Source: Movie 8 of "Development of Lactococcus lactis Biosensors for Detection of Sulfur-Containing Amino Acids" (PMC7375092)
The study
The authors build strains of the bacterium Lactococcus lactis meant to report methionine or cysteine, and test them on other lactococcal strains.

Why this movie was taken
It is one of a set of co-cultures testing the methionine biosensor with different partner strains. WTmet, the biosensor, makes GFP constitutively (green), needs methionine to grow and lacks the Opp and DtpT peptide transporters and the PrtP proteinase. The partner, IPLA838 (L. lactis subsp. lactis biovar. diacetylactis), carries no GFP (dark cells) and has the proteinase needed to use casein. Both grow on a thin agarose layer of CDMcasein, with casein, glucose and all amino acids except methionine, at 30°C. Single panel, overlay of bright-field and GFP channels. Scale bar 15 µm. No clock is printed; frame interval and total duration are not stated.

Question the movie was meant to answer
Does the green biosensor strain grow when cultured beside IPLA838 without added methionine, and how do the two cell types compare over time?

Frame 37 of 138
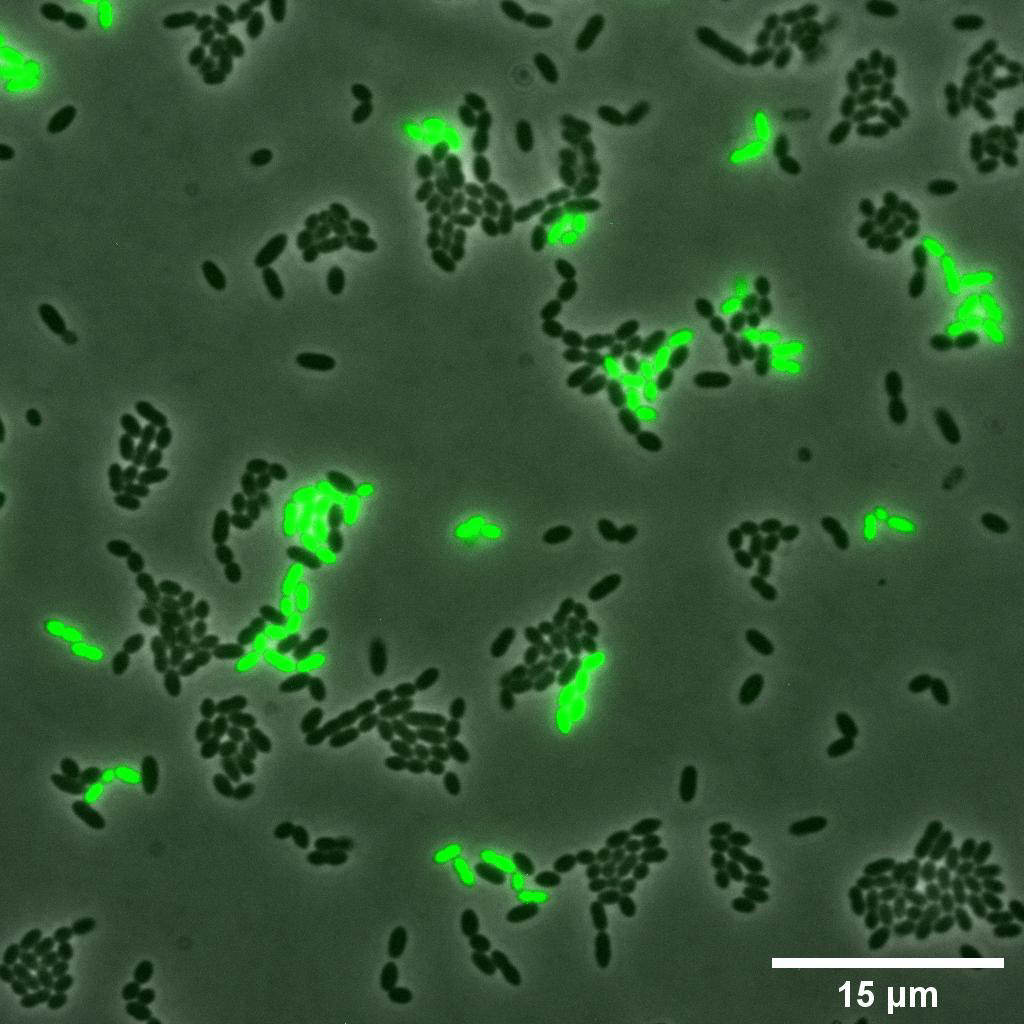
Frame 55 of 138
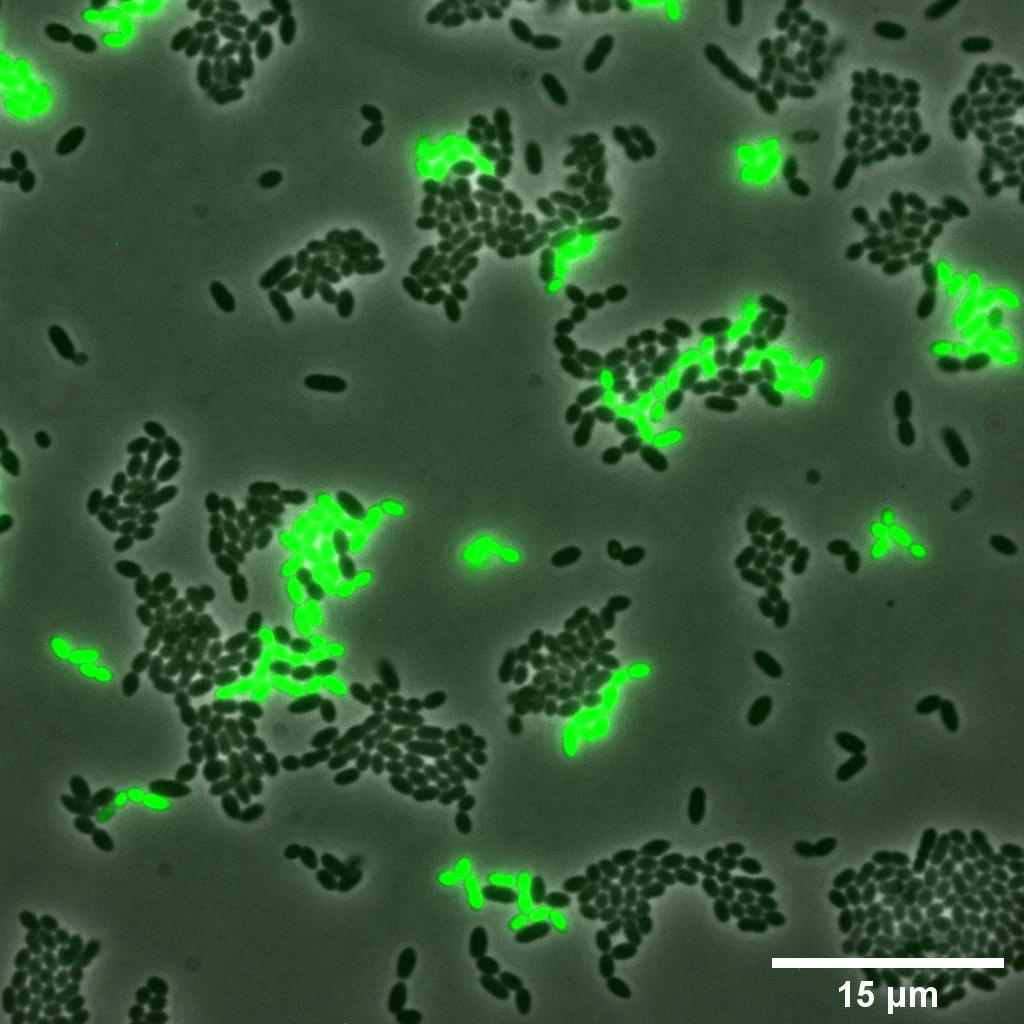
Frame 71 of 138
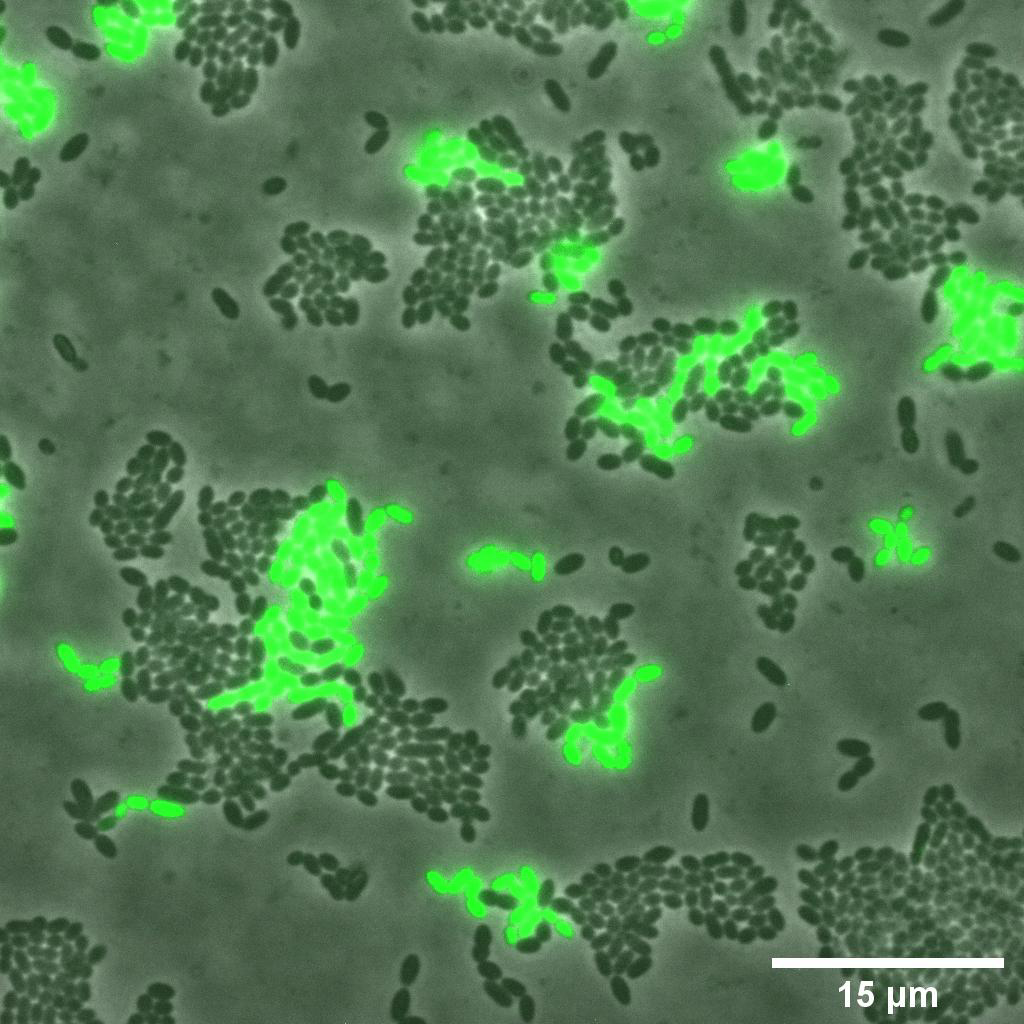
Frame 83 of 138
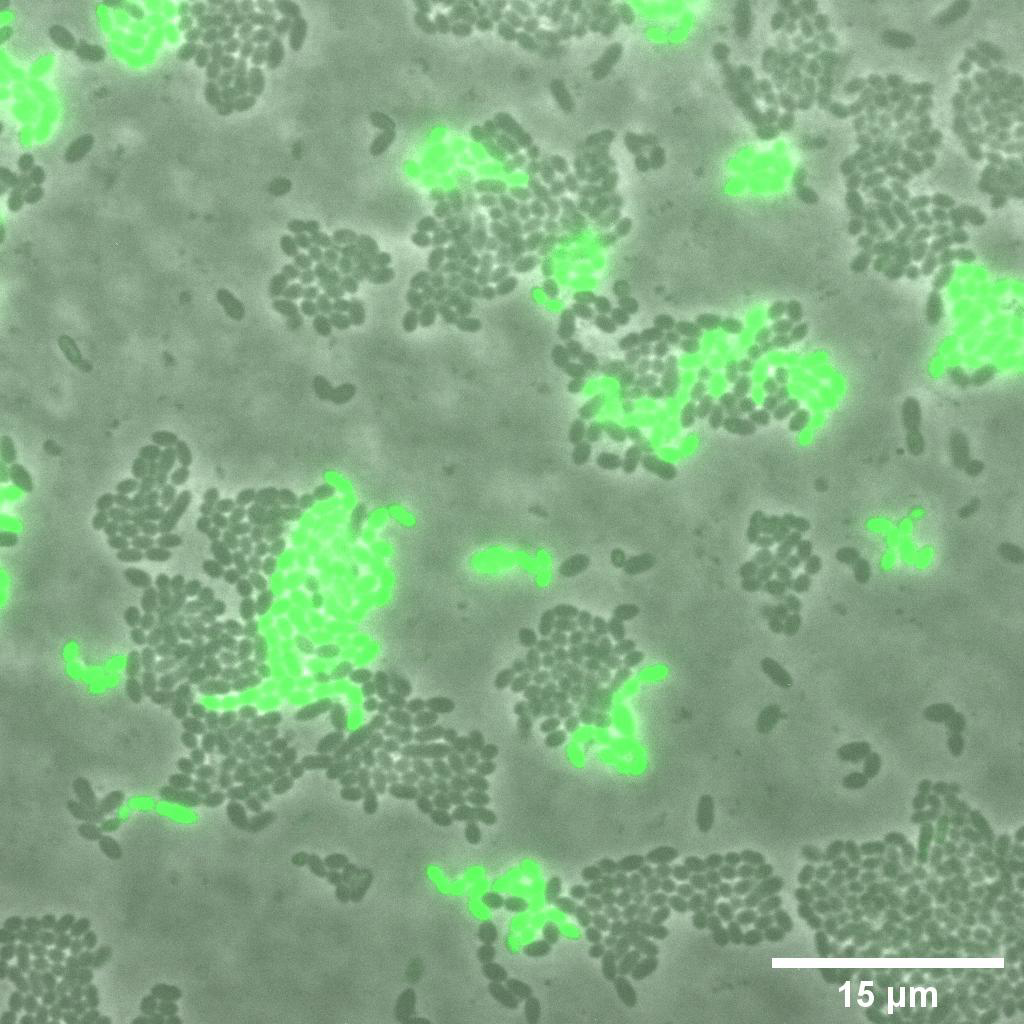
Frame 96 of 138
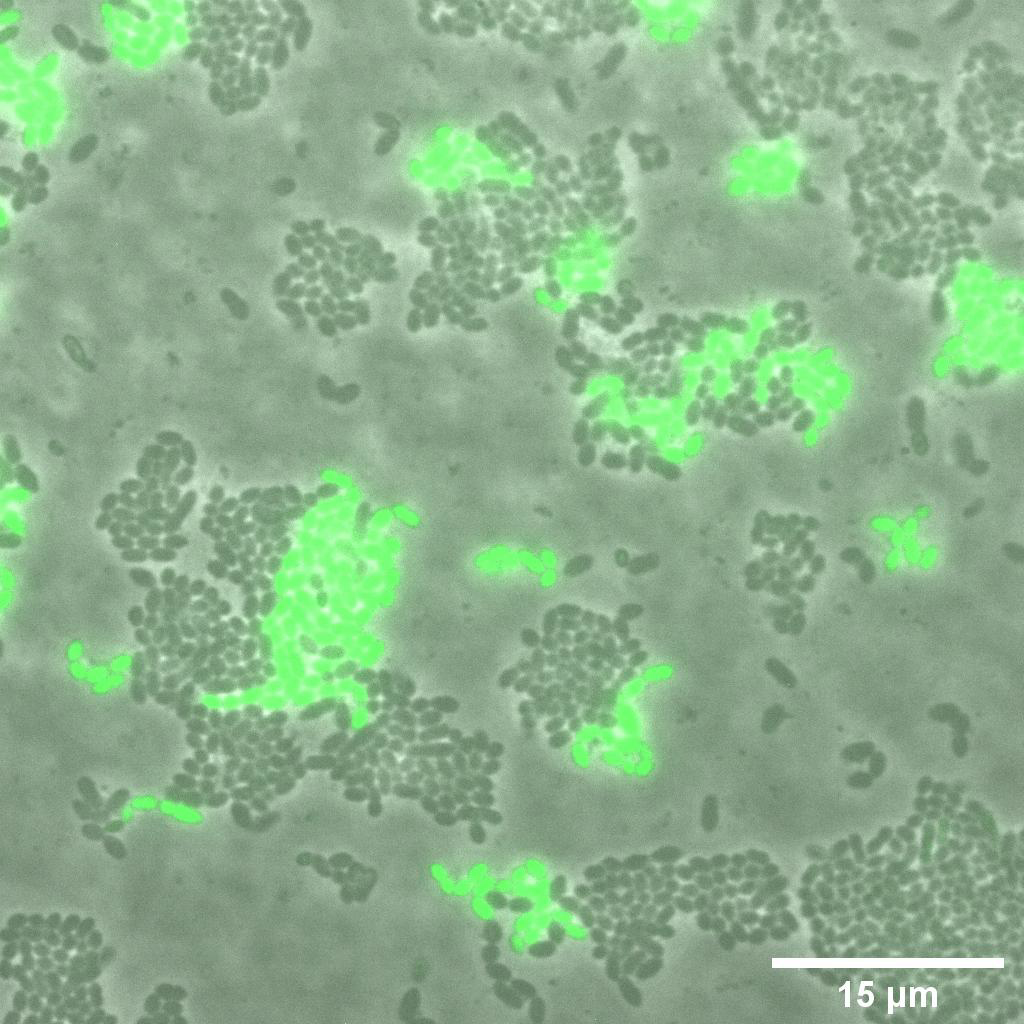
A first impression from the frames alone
The casein-containing agarose turns bright and mottled just as growth ends. Frames: the agarose is even and dark until about 59-63, becomes patchy by 67-71, is brightest around 79-83 and is somewhat darker again by 87 but stays mottled to the end. IPLA838 slows over the same interval and WTmet soon after. Knowledge: casein aggregates when lactic acid lowers the pH. Inference: the cells may have acidified the pad enough to gel the casein, making turbidity a built-in pH landmark and acid a candidate shared growth limit. The partial reversal at 83-87 is not explained by simple aggregation and may reflect rearrangement of the gel or a change in exposure or display scaling.

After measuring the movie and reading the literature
Casein pad clouds as bacterial growth slows
In all five films opened of milk bacteria on a casein-containing gel, the clear gel brightened over a few hours near the time growth slowed; the likeliest but untested cause is the bacteria's acid making casein clump, as in souring milk.

What cannot be settled comes first: no pH was measured, and no buffered, cell-free or proteinase-negative pad exists among these movies. Clouding is seen; acid is inferred.

Lactococci sour milk by making lactic acid, and casein clumps as pH falls. Movie 8 probably shows this inside a microscope pad. In the red channel, which carries bright-field without GFP, open background stays near 50 until about frame 60, then rises smoothly to 138, half-way at frame 73. Dark cells gain about 100 levels while contrast falls to 0.29 of its earlier value, as scattered light would do. Edges stay equally sharp. A new mottle appears and freezes (r = 0.96 between frames 87 and 138), although relative to the brighter background it is no rougher. The field clouds together, regardless of distance from colonies. The first reader's dimming at 83-87 is absent, and the green flood at 97-117 is an overlay rescale.

Brightening occurs in 5 of 5 casein movies and in 0 of 1 casein-free movie. The control has another strain and fewer cells. Onset is at frames 31-33 with PrtP+ and SK11 and at 64-67 with WW4, NCDO176 and IPLA838.

Acid is the likeliest trigger. The medium's glucose can overwhelm its phosphate (my calculation), casein destabilises below about pH 5, and L. lactis brings model cheese close to that. Proteinase action remains a rival, since all five partners are proteinase-positive. Against a fixed acid dose, cumulative cell area at onset varies from 3.2 to 8.1. Figure 5 also shows a clear WT PrtP+ pad at 7 h, whereas Movie 9 would be clouded by 6 h at Movie 7's 10-minute interval; this conflict is unresolved.

Acid as the growth limit is not shown. At 10% clouding, colony motion was largely intact in 4 of 5 casein movies and already falling in WW4. Cells in casein-free Movie 1 stopped without clouding.

Figure 4 displays the mottled IPLA838 pad at 15 h, but the passages read never comment on it. The nearest opened paper, PMC6679467, describes the same gelation in bulk; only its appearance and possible use as a time mark in single-cell movies was not found. The practical lesson is a caution: after onset, cell contrast and clipped GFP in Movie 8's overlay should not be compared with earlier frames.

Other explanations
1) Casein aggregation by proteolysis, e.g. PrtP acting somewhat like rennet (about 15%). For: all 5 clouding movies have a proteinase-positive partner. Against: a cell-bound proteinase should act first near colonies, yet onset shows no distance dependence (1 movie tested, few pixels beyond 40 px). Untested otherwise.
2) Focus loss, drying or condensation (about 5%). Against: edge sharpness is unchanged in the main movie; onset differs with the culture in 5 casein movies and is absent in 1 without casein. One control is thin.
3) Exposure, lamp or display rescaling (about 3%). Against: gradual in 5/5, added light with contrast falling to 0.29, and a new pattern. Real overlay rescales are one-frame steps (frames 97, 118).
4) Other, including out-of-focus cells in the pad or another precipitate (about 5%). Against cells: the texture stays frozen for 50 frames.

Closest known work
Nearest opened: PMC6679467 (passages): sodium caseinate gelled by lactic ferments, aggregation below about pH 5, isoelectric point 4.65. Same process in bulk gels; no cells imaged in the passages read.
PMC4415405 (opened, passages): L. lactis colonies in model cheese by time-lapse confocal, pH 5.05-5.32 after 15 h, opaque matrix. Same organism, but rennet-coagulated and used for diffusion.
PMC4332360 (opened, passages): review of microscopy of bacteria in dairy matrices.
PMC13727554 (opened, passages): L. plantarum gels alginate, partly through acid; another polymer and organism.
PMC6560422, PMC9689448, PMC7058034: search results only.
Left as new: only the sight of it in casein-agarose single-cell movies, and its possible use as a time mark.

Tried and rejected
Reversal at 83-87: absent. Clouding spreading from colonies: no gradient. GFP dimming as a pH readout: in the main movie the fall in green minus red is mostly clipping at 255. In Movie 7, hardly clipped, GFP in cells falls from 82 (frame 55) to 40 (frame 100), but acid, bleaching and changing cell selection cannot be separated. Fixed cumulative-biomass threshold: varies 3.2-8.1. Dark-area and motion curve of Movie 7 in a check: invalid because of a black border, redone in a check. Early motion values are dominated by stage drift. A single dark frame near 95 in Movie 1 was ignored.

